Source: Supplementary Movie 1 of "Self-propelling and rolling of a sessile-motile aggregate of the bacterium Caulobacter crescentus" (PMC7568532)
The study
Wild-type C. crescentus (CB15) has a swimming swarmer stage with one flagellum and a sessile stalked stage. Stalked cells can join by their adhesive holdfasts into roughly spherical clusters called rosettes, typically 5–10 µm in diameter. Dividing members can carry a new flagellated daughter cell. The authors use microscopy and tracking to study the behaviour of whole rosettes.

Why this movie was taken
It follows many rosettes in one field over a long period. They are in growth medium sealed between two coverslips about 50 µm apart, seen by phase contrast on an inverted microscope; no fluorescent marker is used. It is a single panel, 152 µm × 152 µm. Dashed circles mark tracked rosettes, numbers (up to 18) identify them, and coloured lines are their trajectories; colours only help tell tracks apart. Not every object in the field is tracked. The printed clock runs from 0 to about 645 s.

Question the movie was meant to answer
What happens to the positions of individual rosettes over about ten minutes, and what do their paths look like?

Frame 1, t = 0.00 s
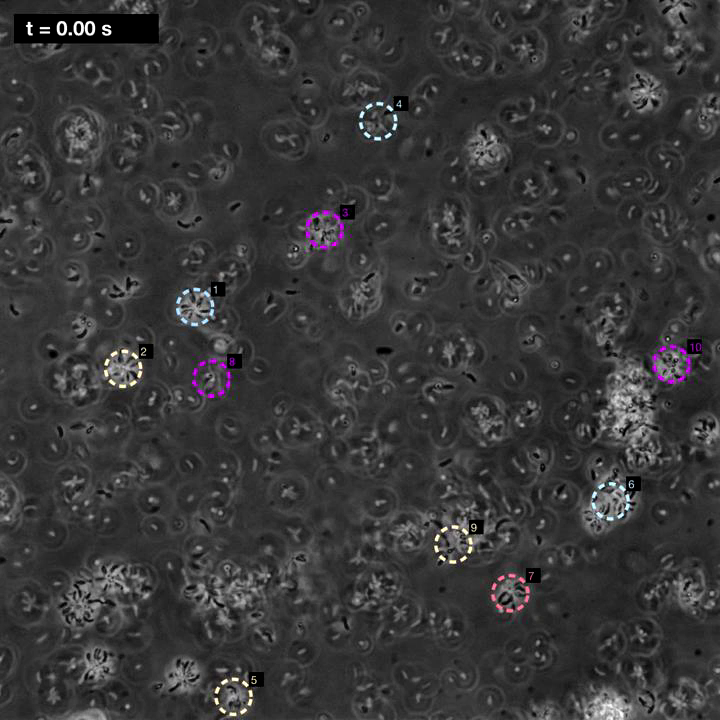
Caulobacter crescentus lives two ways: a swarmer cell swims with one rotating polar flagellum, and it later becomes a stalked cell with an adhesive holdfast at the same pole. When stalked cells stick together by their holdfasts, they form a rosette, with stalked poles meeting at the centre and cell bodies pointing outward, as in rosette 1 and several untracked clusters here, where rods radiate from a common core. In a dividing member the new flagellum forms at the free outer pole, so a rosette could carry a few motors on its rim, each pushing in its own direction. Phase contrast resolves neither flagella nor, at this scale, individual stalks, so which rosettes carry motors is unknown.

The culture is a mixed population: single or paired cells, rosettes of a few to many cells, and larger irregular aggregates. Cells in focus are dark rods, whereas many others appear pale and ringed because they lie at other depths in the 50 µm chamber. Ten rosettes are marked, without trajectories yet, so nothing can be said about movement. The coming minutes test whether rosettes stay put, jiggle by Brownian motion, drift together with flow, or each follow a path of their own, as flagellar propulsion would predict.

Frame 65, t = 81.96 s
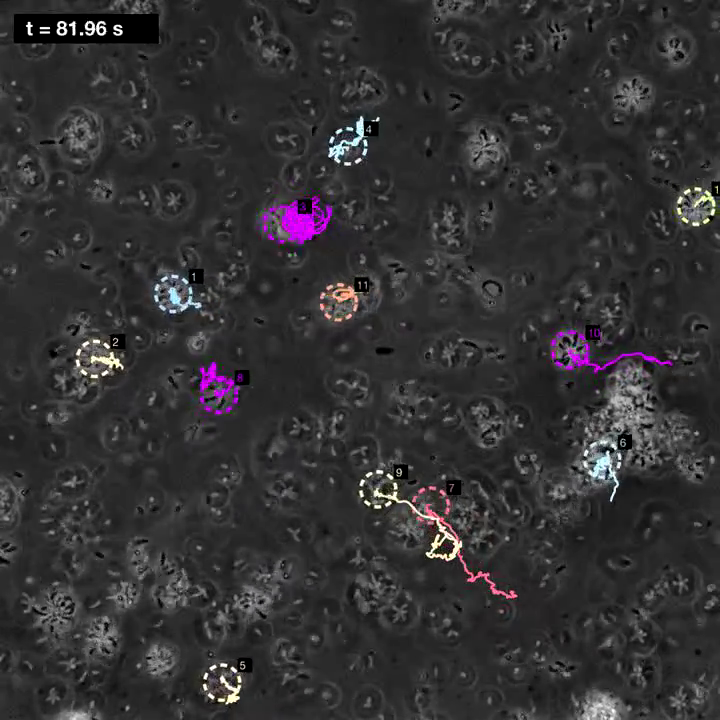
Several rosettes are moving under their own power, each along its own path, most simply explained by flagellated daughters whose combined thrust on the cluster does not cancel. Rosettes 7, 9 and 10 end about 20–25 µm from their starts, whereas Brownian motion should carry an 8 µm sphere only about 4 µm in 82 s. They also change pace: 7 and 9 linger, 9 retracing loops, then each runs roughly 12 µm between about 55 and 68 s, while 10 makes its fastest run between 27 and 41 s. Rosette 6, with a smaller cluster beside it, travels about 10 µm within the first 15 s up to the edge of the large aggregate and then only jostles there, so propulsion brought it to a neighbour that may be hindering it.

Rosette 3 instead winds densely within a patch about 15 µm across, as expected if off-centre thrust also turns the cluster; a tether could confine it too. Rosettes 1, 2 and 5 shift only 4–6 µm, which diffusion could explain.

Many tracked rosettes drift the same way, so weak flow may contribute, but several untracked clusters stay fixed, ruling out stage drift, and the differing timing and loops argue against flow as the main cause.

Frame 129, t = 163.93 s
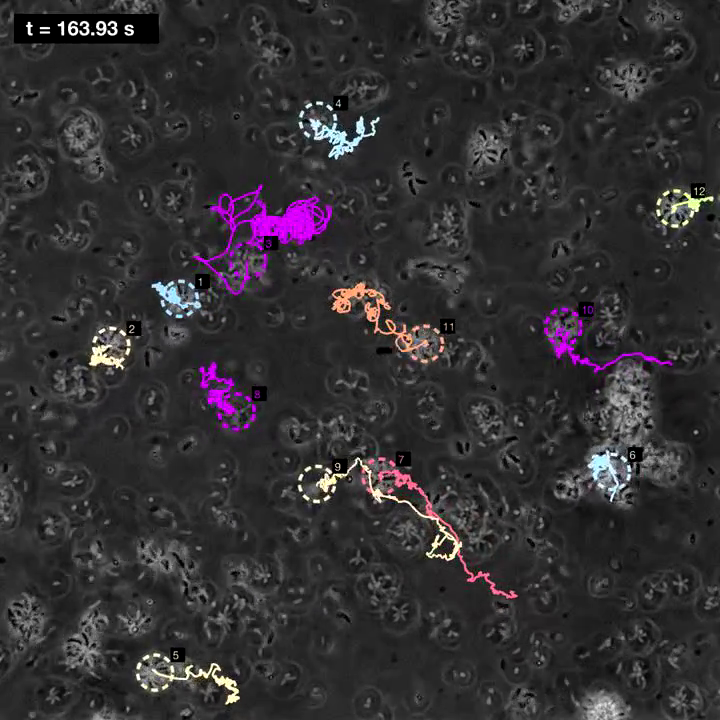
Rosettes 3 and 11 now show what unbalanced thrust probably does: pushing off-centre, it turns the cluster as well as moving it, so the path curls. Rosette 11 winds in small loops until about 123 s, then strings them into an advance, ending about 20 µm away. Rosette 3 coils while creeping sideways, then after about 137 s breaks into wide arcs at roughly 2 µm/s. That escape makes a fixed tether unlikely, and suggests its balance of force and torque shifted, perhaps as a motor switched direction or a daughter matured or left; these frames cannot tell which.

Rosette 5, earlier compatible with diffusion, makes about 10 µm of its advance after 150 s, so it too is probably propelled. Rosettes 9 and 10 slow after earlier runs, while 1, 2 and 6 end within 4–5 µm of where they were, as diffusion allows. Rosette 11 travels opposite to 5, 7 and 9, weakening the case for shared flow.

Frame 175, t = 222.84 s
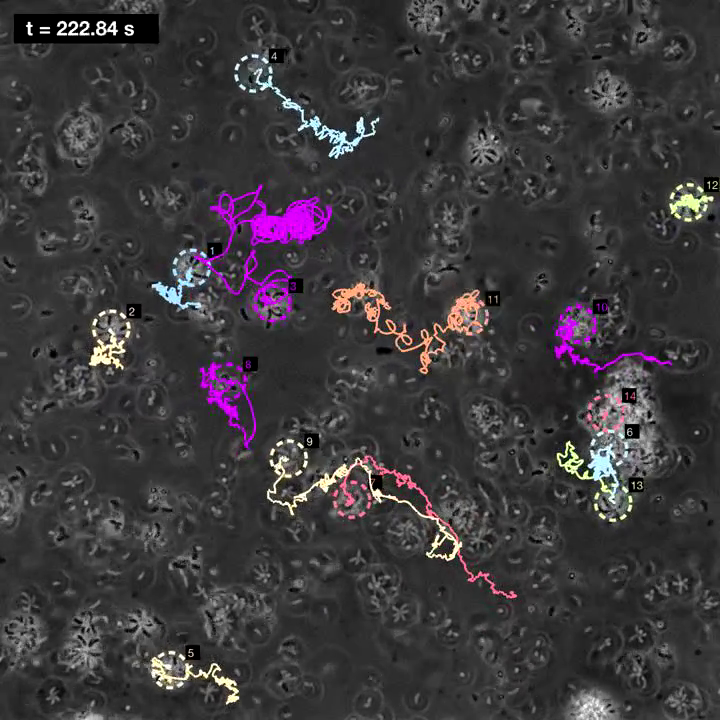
Propelled rosettes keep switching among steady advance, looping and near-stalling, as expected if a few rim motors change their combined push while the cluster turns. Rosette 4 advances fairly steadily for about 17 µm, several times the expected diffusion, so it now joins the propelled group. Rosette 8 creeps outward until about 210 s, then turns sharply and covers roughly 15 µm in about 5 s, near 3 µm/s. Thermal rotation of a sphere this size would take minutes, so a motor reversal or active torque is likelier; dividing Caulobacter cells on beads reverse their flagellum every few seconds (PMC9568603). Its return along a separate arc argues against simple backtracking.

Rosette 11 heads off in a new direction after about 174 s, then coils again from about 193 s, while rosette 3 drops from wide arcs into local loops. Newly tracked 13 shifts about 8 µm between 204 and 213 s, roughly opposite to rosette 4's heading, further weakening shared flow. Rosettes 2, 5, 10 and 12 move only 3–4 µm net; for 5 and 10, earlier runs have evidently lapsed.

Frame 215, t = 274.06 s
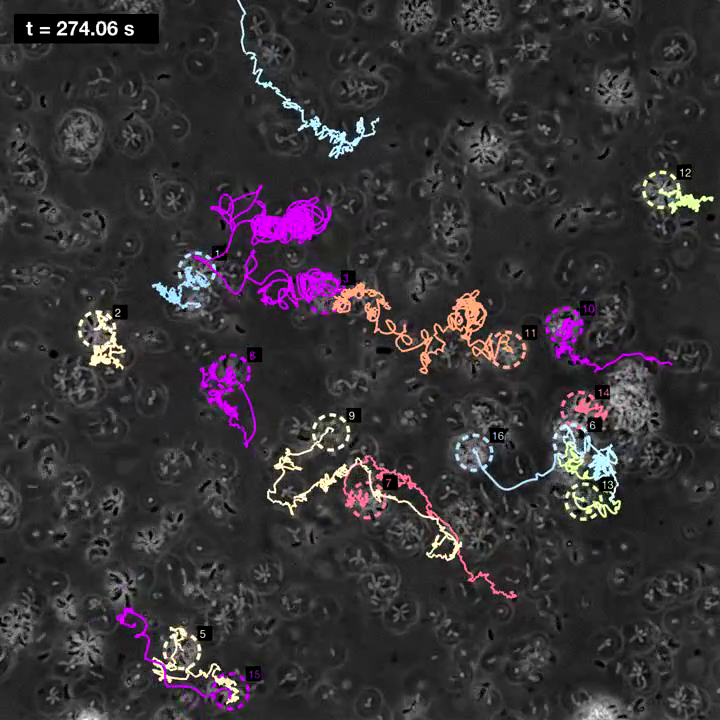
A fast run shows how little thrust a rosette needs. Rosette 15 turns locally until about 265 s, then covers roughly 27 µm by 274 s, averaging near 3 µm/s, the pace rosette 8 reached earlier but held for longer. Stokes drag on an 8 µm sphere at that speed is about 0.2 pN, whereas the flagellum of a dividing Caulobacter cell on a trapped bead pushes with up to 1.2–1.5 pN (PMC9568603), so one or a few uncancelled motors would suffice. Its change of pace could mean that opposing motors fell out of balance or that the cluster came free of a surface.

Rosette 16 sweeps a smooth arc after about 257 s, as steady thrust with slow turning would produce. Rosette 9 stalls, then runs about 8 µm between 257 and 265 s. Rosette 4 swims out of the field by 239 s. Rosette 3 coils while advancing about 11 µm, so its torque persists; 11 leaves its coil at about 239 s.

Rosettes 6, 12, 13 and 14 shift 5–8 µm the same way, so weak local flow may add to propulsion there, but 9, 11 and 15 head oppositely. Rosettes 1, 2, 8 and 10 stay within diffusive range.

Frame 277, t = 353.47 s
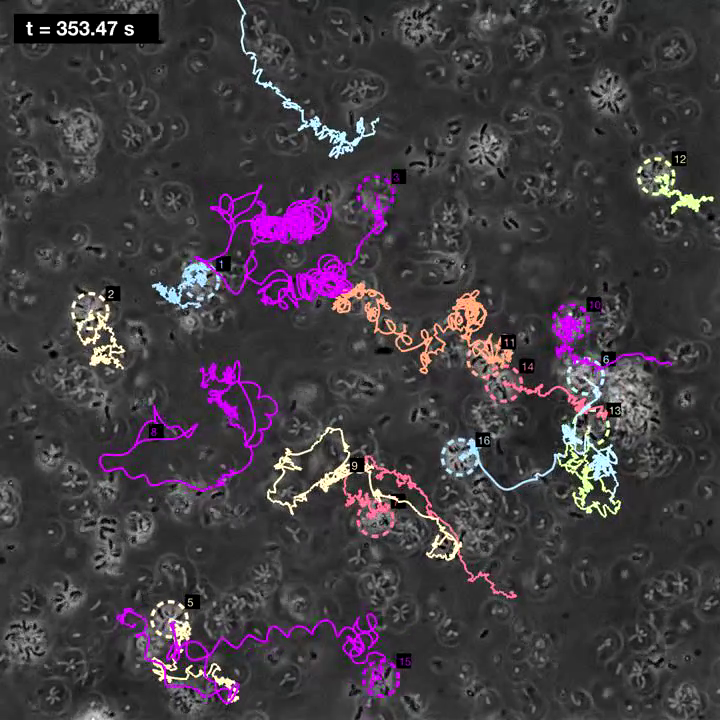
Rosettes 8 and 15 now trace wavy, scalloped and looped paths, as expected when a flagellar push that misses the cluster's centre turns it while driving it forward. Rosette 15 advances about 34 µm between 287 and 301 s along near-regular waves, probably a flattened view of a helix, then lapses into loops. Nothing shows a cell joining or leaving, so the same motors may simply have shifted their balance of force and torque. Rosette 8 scallops forward by 301 s, then sweeps a wide curve at roughly 3.5 µm/s between 314 and 327 s; its marker, like that of 9, later disappears, which does not show that either stopped.

Rosette 3 leaves its coil after about 301 s and moves roughly 17 µm. Rosette 6 advances about 12 µm between 301 and 314 s, while 14 heads off almost perpendicular to it, arguing against one shared flow in that corner. Rosette 13 shifts about 15 µm the same way as 6 but more gradually, so a weaker local flow beside separate propulsion remains possible. Rosette 16 has nearly stalled; 1, 2, 10 and 12 remain within diffusive range.

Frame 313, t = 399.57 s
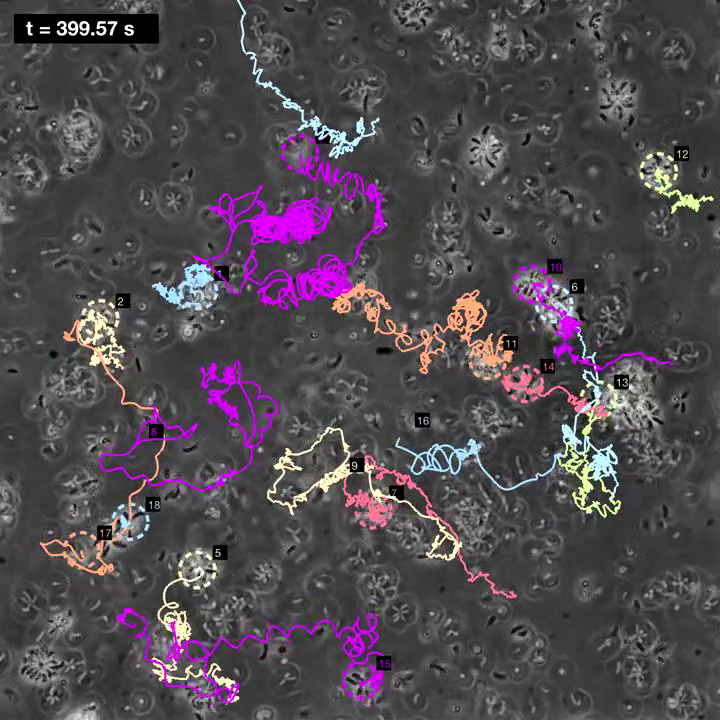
Rosettes can stall and then resume, so a lull need not mean the motors are lost. Rosette 16, nearly still until about 369 s, then coils forward in loops roughly 5 µm wide, as off-centre thrust would produce; its marker is gone by the end. Rosette 3 lingers until about 376 s, then coils about 18 µm onward on a new heading, so its turning tendency survived the straighter phase. Probably the same flagella regained a net push, though release from a surface could also explain the restarts.

Newly marked 17 runs nearly 50 µm between 361 and 377 s, at least 3 µm/s, which needs only one or a few uncancelled motors, then turns back on itself. Rosette 5 curves away after about 384 s.

Rosettes 10 and 6 creep about 12 and 16 µm, so 10 has left its diffusive range. They travel the same way and end touching or overlapping, so local flow or mutual dragging may contribute; neighbour 14 shifts about 4 µm differently. Rosettes 1, 2, 12 and 15 barely move.

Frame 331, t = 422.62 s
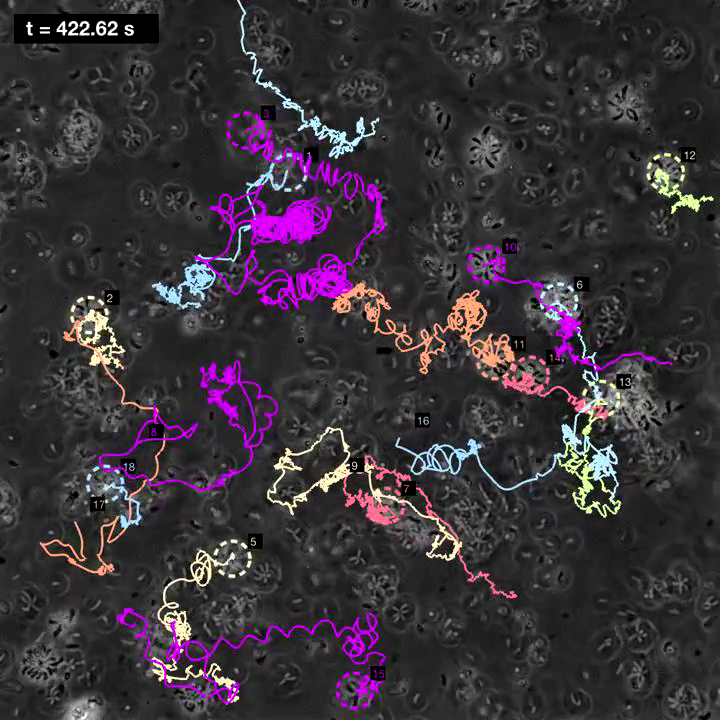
Rosette 1 shows that a rosette within diffusive range can still become a swimmer. Nearly still for almost seven minutes, it sets off at about 401 s and ends roughly 31 µm away, reaching at least 3.5 µm/s between 411 and 415 s before turning sharply. Thermal motion cannot do this. Perhaps a newly maturing daughter's flagellum began turning, opposing motors lost their balance, or the cluster came free of a surface or neighbour; no such event is resolved.

Close encounters need not bind rosettes. Rosette 10 leaves rosette 6 by about 10 µm, mostly before 407 s, weakening my suggestion of mutual dragging. Rosette 1 passes rosette 3 with overlapping outlines, then they separate; they may have been at different depths, or their holdfasts may be buried in the cores.

Rosette 3 coils 12 µm onward, 5 loops and then slows, and 18 runs about 9 µm after 407 s. Rosettes 2, 6, 11, 12, 13, 14 and 15 barely move, arguing against shared flow.

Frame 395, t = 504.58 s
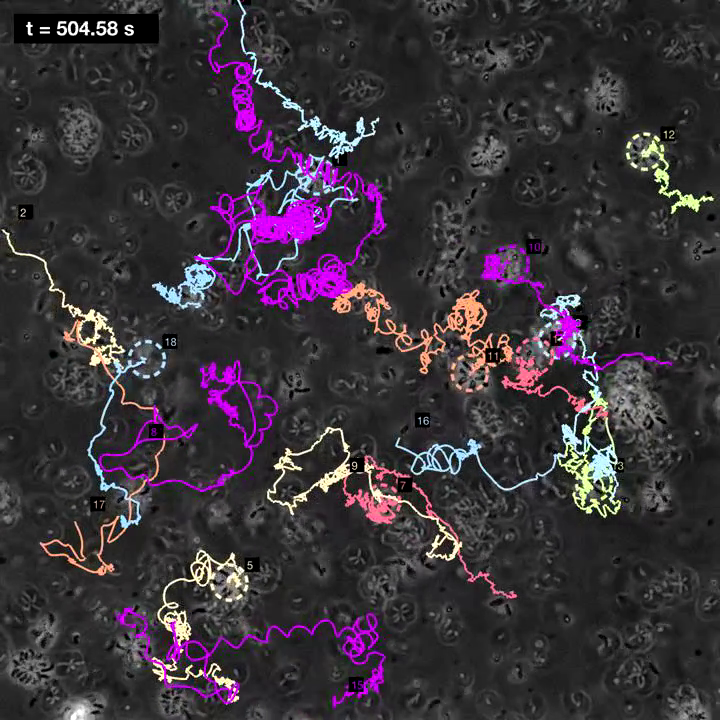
A long-quiet rosette has again become a swimmer. Rosette 2, within diffusive range for over seven minutes, departs after about 464 s and leaves the field by 504 s, covering roughly 12 µm between 478 and 490 s. Rosette 18 similarly waits until about 464 s, then runs and curves to end about 28 µm away. Even rosette 12, the quietest, makes a single hop of about 6 µm in 5 s near 432 s and then settles again, too fast for diffusion, so motors can act in brief isolated bursts. A change in motor balance, a newly active daughter or release from a surface could each explain these starts.

Rosette 3 coils, then straightens after about 464 s and also exits, probably with its force-to-torque balance shifted once more. Rosette 15 drifts about 5 µm and slips over the nearest edge at about 448 s. Rosettes 2, 3 and 18 head broadly alike, so local flow may help, but nearby untracked clusters stay put, while 13 runs about 15 µm the opposite way between 450 and 464 s.

Rosette 1 makes a wide circuit yet ends only 6 µm from its position at 423 s, so small net displacement can hide propulsion. Rosette 6 moves about 9 µm after 490 s, back beside 14. Rosettes 5, 7, 11 and 14 stay near diffusive range.

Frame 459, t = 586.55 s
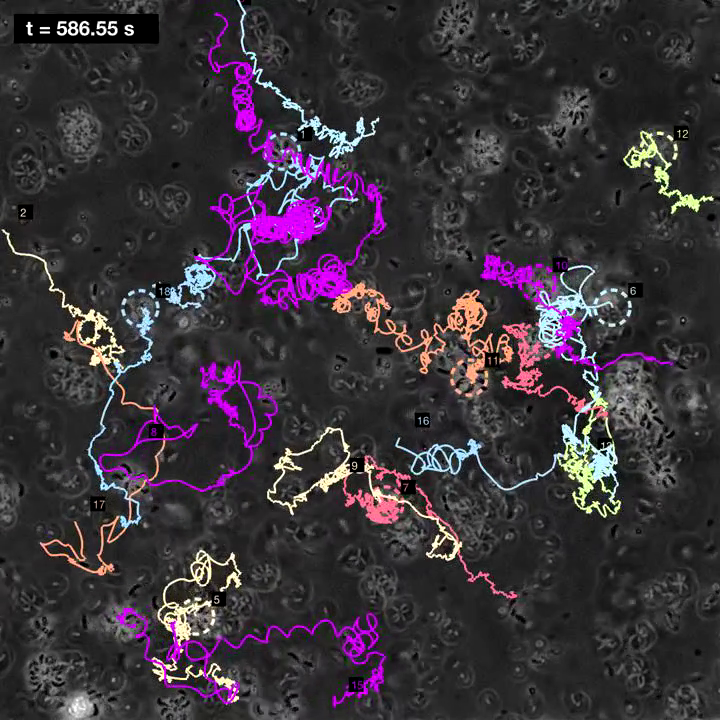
Rosette 6 shows the balance between torque and thrust shifting again. Until about 545 s it spins out tight loops roughly 5 µm wide beside rosette 14, then leaves and, after about 572 s, sweeps wider arcs to end about 13 µm from its start. Probably the same off-centre motors gained net push relative to torque. It comes up against rosette 10 near 559 s and then separates, so contact again does not bind grown rosettes together.

Rosette 12, quiet so far apart from its short hop near 432 s, becomes continuously active only after about 572 s, tracing loops several micrometres across; late activation of a motor or release from a surface could explain this. Rosette 5 travels about 11 µm by 545 s, then partly doubles back. Rosettes 1 and 18 each shift about 10 µm more gradually, and 10 creeps about 7 µm in small coils. An untracked rosette near 12 moves about 8 µm the opposite way, so shared flow remains unlikely. Rosettes 7 and 11 barely move.

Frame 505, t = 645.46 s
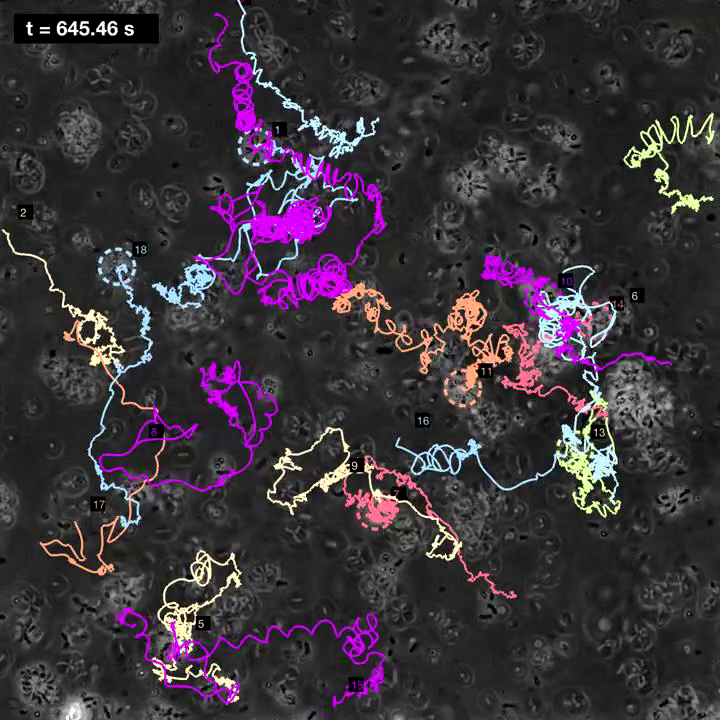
Rosette 12 now does what an off-centre push predicts: the local loops that began its activity open into a regular zigzag, probably a flattened helix. It takes roughly 5 s per wave, swings about 6 µm each time, advances about 12 µm between 587 and 616 s, then leaves the field. Such even turning suggests that the same motors kept a steady ratio of thrust to torque.

Rosette 6 curves back toward rosette 14, and its marker ends by 606 s, which need not mean it stopped. Rosette 14, long sluggish, then shifts about 10 µm, mostly between 606 and 626 s; its own flagella or a neighbour's wake could explain this. Rosette 18 advances about 10 µm in a different direction, while 7 and 11 barely move. An untracked rosette also travels roughly 17 µm.

Over the whole movie, rosettes behave as intermittent swimmers, with individual paths mixing runs, coils and long pauses. That fits a few unbalanced flagella better than diffusion or shared flow, though the motors themselves were never resolved.

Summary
*Caulobacter crescentus* rosettes are stalked cells joined at their holdfasts, with bodies pointing outward. Flagellated daughters on the rim probably push in different directions, so a rosette moves only when their thrusts fail to cancel, and it turns when the net push is off-centre. By 82 s rosettes 7, 9 and 10 had outrun diffusion, while rosette 3 coiled locally. Rosette 3 then alternated coils with straighter travel until it left the field by about 504 s. Rosette 8 turned sharply at 210 s, rosette 15 advanced in waves at 287–301 s, rosette 8 swept wide curves by 327 s, and rosette 17 ran nearly 50 µm at 361–377 s. Fast runs of about 3–4 µm/s need only 0.2–0.3 pN, well below the 1.2–1.5 pN measured for one flagellum of a dividing cell on a bead (PMC9568603). Long-quiet rosettes set off late: 1 at about 401 s, 2 after 464 s and 12 after 572 s, following a lone 6 µm hop near 432 s. Many untracked clusters stayed put, and tracked rosettes took different headings, so stage drift or shared flow cannot be the main cause.

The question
Many rosettes change position by tens of micrometres, each on its own path and schedule. Paths mix runs, arcs, coils, waves and local jiggling, often within one track. Diffusion of an 8 µm sphere would give only about 12 µm in ten minutes. Rosettes 2, 3, 4, 12 and 15 pass out of the field, while others pause or return near earlier positions. The movie clearly answers what the positions and paths do; 222.84, 353.47, 504.58 and 645.46 s show it best. It answers the cause only partly: flagella are unresolved, depth is flattened, tracks have different lengths, and tracked rosettes may be a mobile subset. The study's close-up movies of single rosettes show them turning over within seconds, both near and far from a coverslip, which supports the active torque inferred here.

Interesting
1. Rosette 3 resumes coiling after straighter stretches, with loops about 8 µm wide early but nearer 4 µm in its last coil. The same motors may persist while their thrust-to-torque ratio changes, or a coverslip may bend the path. I am moderately sure of the pattern, less of its cause. Labelled flagella and three-dimensional tracking at different heights would separate these.

2. Rosettes 1, 2 and 12 set off after minutes within or near diffusive range, 12 with only one brief hop beforehand. A daughter's flagellum may have started rotating, opposing motors may have lost balance, or a surface may have released the cluster. In dividing cells on beads the flagellum works for about 200 s before the daughter leaves (PMC9568603), so each daughter could power a rosette for only a few minutes. The late starts are clear; the cause is a guess. Flagellar labelling through division, with paralysed-motor mutants as controls, would test it.

3. Rosettes 6 and 10 come together and separate. Their holdfasts may be buried or cured, so grown rosettes do not merge. Confidence is low because they may differ in depth. Confocal imaging with lectin-labelled holdfasts would show whether they touch and whether adhesive is exposed.

